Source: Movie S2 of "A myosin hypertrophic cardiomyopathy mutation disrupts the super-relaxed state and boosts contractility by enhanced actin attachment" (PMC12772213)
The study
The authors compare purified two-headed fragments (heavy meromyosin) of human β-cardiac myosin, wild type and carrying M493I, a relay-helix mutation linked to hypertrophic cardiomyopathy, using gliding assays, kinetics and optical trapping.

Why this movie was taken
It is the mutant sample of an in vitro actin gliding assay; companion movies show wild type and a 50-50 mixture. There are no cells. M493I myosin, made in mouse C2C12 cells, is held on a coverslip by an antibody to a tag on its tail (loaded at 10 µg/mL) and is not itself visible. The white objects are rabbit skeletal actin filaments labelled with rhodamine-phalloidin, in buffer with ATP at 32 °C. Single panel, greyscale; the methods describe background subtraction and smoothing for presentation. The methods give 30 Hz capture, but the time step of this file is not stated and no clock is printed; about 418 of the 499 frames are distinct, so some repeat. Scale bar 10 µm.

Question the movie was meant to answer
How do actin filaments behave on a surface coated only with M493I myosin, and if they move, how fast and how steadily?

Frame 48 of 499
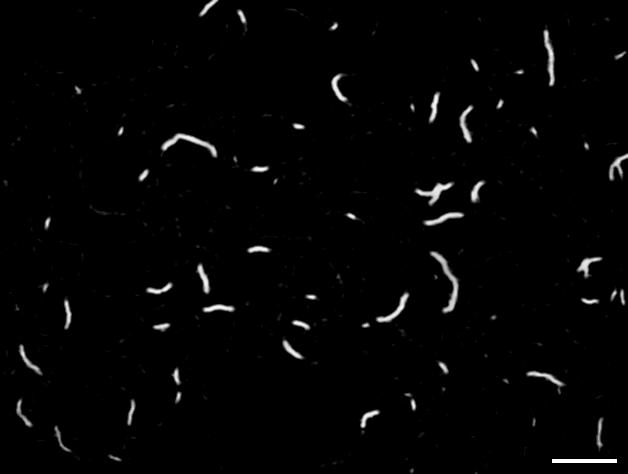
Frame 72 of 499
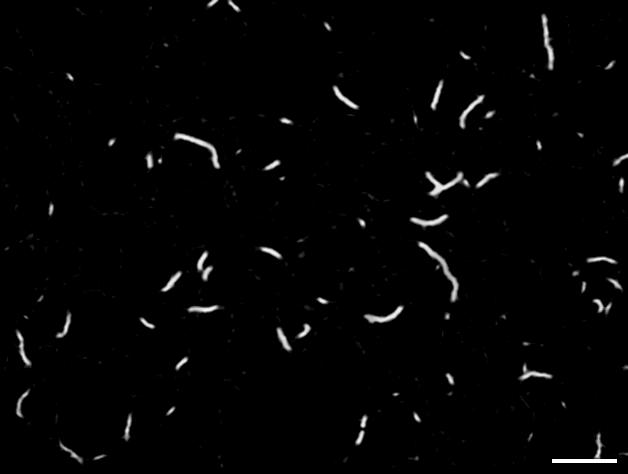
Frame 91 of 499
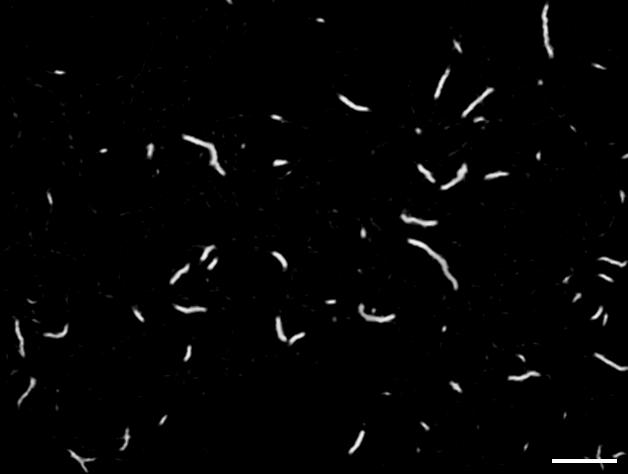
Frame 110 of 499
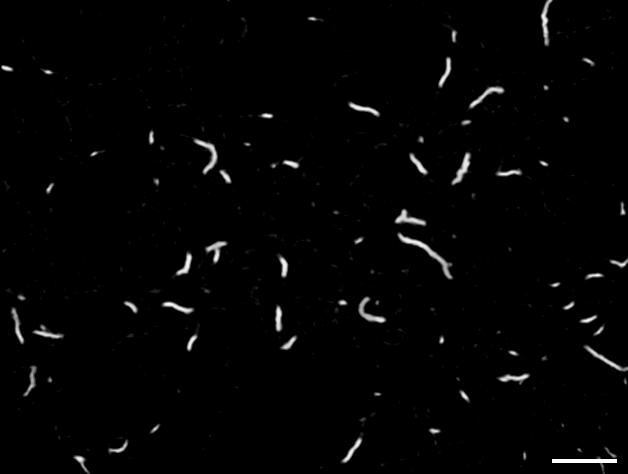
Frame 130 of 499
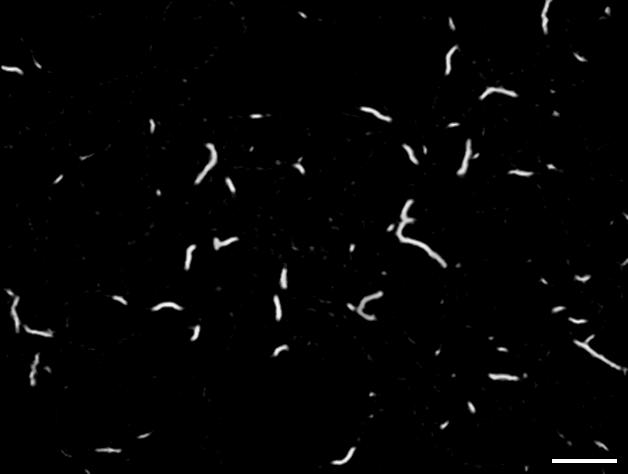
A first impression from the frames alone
Gliding paths may turn preferentially clockwise, with some filaments nearly circling. Seen: three filaments followed through the sheets keep turning the same way. The probable rear break product of the upper-left filament goes right, down, left (by about 190), up (about 286), right (320-357), then down (387-436), more than a full turn. The filament above the central one goes up-right (226), right (262), down (310), down-left (342), left (381), up (453-465), about 270 degrees. The filament left of centre goes up-right, right, down, then left by 453, roughly 200 degrees. The upper-right filament also goes down, left, then up (171-411). Counterexamples exist: the C-shaped filament first turns clockwise but turns counterclockwise from about 250 to 450, and the hairpin filament alternates. Inference: if path direction is randomised over roughly 10 um, more than 360 degrees in about 35 um would be rare, but these cases were picked by eye. Possible causes are a chiral component of the myosin stroke (torque on actin), lasting intrinsic filament curvature, or chance. Image mirroring would only change the sign. The notes treat all turning as random thermal steering.

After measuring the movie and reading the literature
Mutant heart myosin steers actin slightly clockwise
In this one movie, actin filaments gliding on a heart-disease mutant myosin drift clockwise on screen by about 2.7 degrees per micrometre on average (31 tracks turned more than 90 degrees clockwise, 6 the other way), while one movie of normal myosin shows no such drift and one half-and-half movie shows a weak one.

A gliding filament's leading tip searches for the next motor by thermal motion, so paths should bend left and right equally. The first reader suspected otherwise from a few filaments. Tracking every filament bears this out in weaker form: on M493I the average path bends clockwise on screen by 2.68 degrees per µm (95% CI 1.5-3.8, 149 tracks, 1535 µm). Of these, 87 turned clockwise and 62 the other way (p = 0.049), but among net turns above 90 degrees the split is 31 to 6. Random bending dominates: over 20 µm the mean is 53 degrees and the SD 85. Near-circling is rare, and the left-of-centre filament nets only 91 degrees.

Untested comes first. There is one field per condition, no replicate mutant chamber, no speed-matched wild type, no twirling measurement, and camera mirroring is not stated. A chamber difference cannot be excluded, and the true hand is unknown.

The bias is not made by choosing: without the named filaments it is 2.33 (p = 0.0001), although the simple track count is then not significant (p = 0.22). Its sign is the same in each time third, quadrant and heading class. Mirroring reverses it, and single-frame shapes give 2.12 (0.8-3.4), which rules out camera rotation. There is no swirl about the field centre.

Wild type gives 0.10 (-0.6 to 0.8), with 130 tracks clockwise and 135 counterclockwise. A bias added to its paths is recovered, so this null is informative per µm. Per frame it is not: mutant minus wild type is 0.205 degrees, interval -0.03 to 0.44. A common torque made visible by slow gliding is a live rival. The mixture is nearly as slow and gives 1.17 (0.5-1.9), but its stretch counts are not significant, and its difference from the mutant includes zero once named filaments are removed. A graded dose effect is only suggested.

The best reading, inferred, is an off-axis stroke component acting on the free tip. This is published for Chara myosin XI at 18 degrees/µm, while skeletal myosin II was near straight at 0.47. That paper points to a lever arm tilted in the ADP state of myosin IC; M493I slows ADP release fivefold. The link is speculation.

The source paper's text, Fig. 1 and supplement report speed and smoothness, not turning. Eight searches found no report of directional path turning for cardiac myosin. It is a new case of a known kind, shown in one field.

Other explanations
1. Chance plus eye-picking, 5%. For: track count alone is marginal (87 of 149). Against: survives removal of the named filaments (p = 0.0001-0.0004); zero-bias walks of matched variance give SD 0.53, maximum 1.92 in 2000 runs; 31 vs 6 large turners.
2. Flow, drift or image rotation, 3%. Mean tangential speed about the centre 0.0015 µm/frame (-0.008 to 0.011) against gliding 0.0885; all headings turn the same way; single-frame shapes show it. No stuck object was available as a fiducial.
3. Tracker handedness, under 1%: the mirrored movie reverses the sign.
4. A similar small torque in WT and mutant, acting per unit time, so slow gliding turns more per µm, 27%. For: WT per-frame interval (-0.18 to 0.24) reaches the mutant's 0.237; slow half of mutant tracks 4.4 vs 2.0 deg/µm. Against: the mixture is nearly as slow but turns about half as much, though that per-time difference just touches zero. This would still be motor chirality.
5. Chamber or field difference between single recordings (motor density, surface, actin), 30%. Not excludable with n = 1 field per condition.
6. Intrinsic filament curvature, 3%: should not favour one hand across filaments, and turning memory is short (autocorrelation 0.17 at 2 µm, 0.06 at 3 µm).
The percentages for 4 and 5 overlap with the motor cause and do not sum to one.

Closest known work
Nearest, opened: PMC12867714 (passages read): Chara myosin XI steers actin CW seen from the myosin side at 18 deg/µm, attributed to the leading tip; Chara braunii XI-3 3.1 +/- 8.7; rabbit skeletal myosin II 0.47 +/- 8.8, called nearly straight; cites chiral paths for myosin IC and Drosophila myosin ID. Same: signed path curvature in gliding. Left as new here: a cardiac myosin II with a disease mutation, with bias 2.7, weaker and of unverified hand; near-zero WT agrees with their myosin II.
PMC10646037 (passages read): myosin IC corkscrews actin left-handed; cites the same hand for myosin II and V. Axial rotation, not path turning.
PMC10374968 (passages read): Myo1D turns actin counterclockwise, Myo1C has no preference.
PMC12597268 (passages read): same tag and antibody, WT and S532P cardiac myosin; the passages found give speed and force, no path handedness.
PMC5524339 (search opening only): long-lived myosin II mutant mixed with HMM; speed.
PMC3461085 (Myo1c asymmetric motility) could not be opened.

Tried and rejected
Rejected: eye selection, tracker asymmetry, threshold and step choice, one quadrant or period, heading-dependent steering, swirl, image rotation. Rejected as overstated: near-circling as common, and turning memory beyond the mean (variance per µm 429 at 5 µm, 364 at 20 µm after removing the mean).
Measurements against the reading: mutant minus WT per frame includes zero; mutant minus mixture per µm without named filaments 1.17, CI -0.17 to 2.5; mixture counts of 5 and 10 µm stretches not significant (p = 0.23, 0.24), its tracks >= 10 µm p = 0.07, its net turns >90 deg 23 CW vs 11 CCW, p = 0.058, smallest filaments -0.28 (-1.5 to 1.0); mutant middle-size filaments 1.63 (-0.25 to 3.3). So the graded dose response is suggestive only.

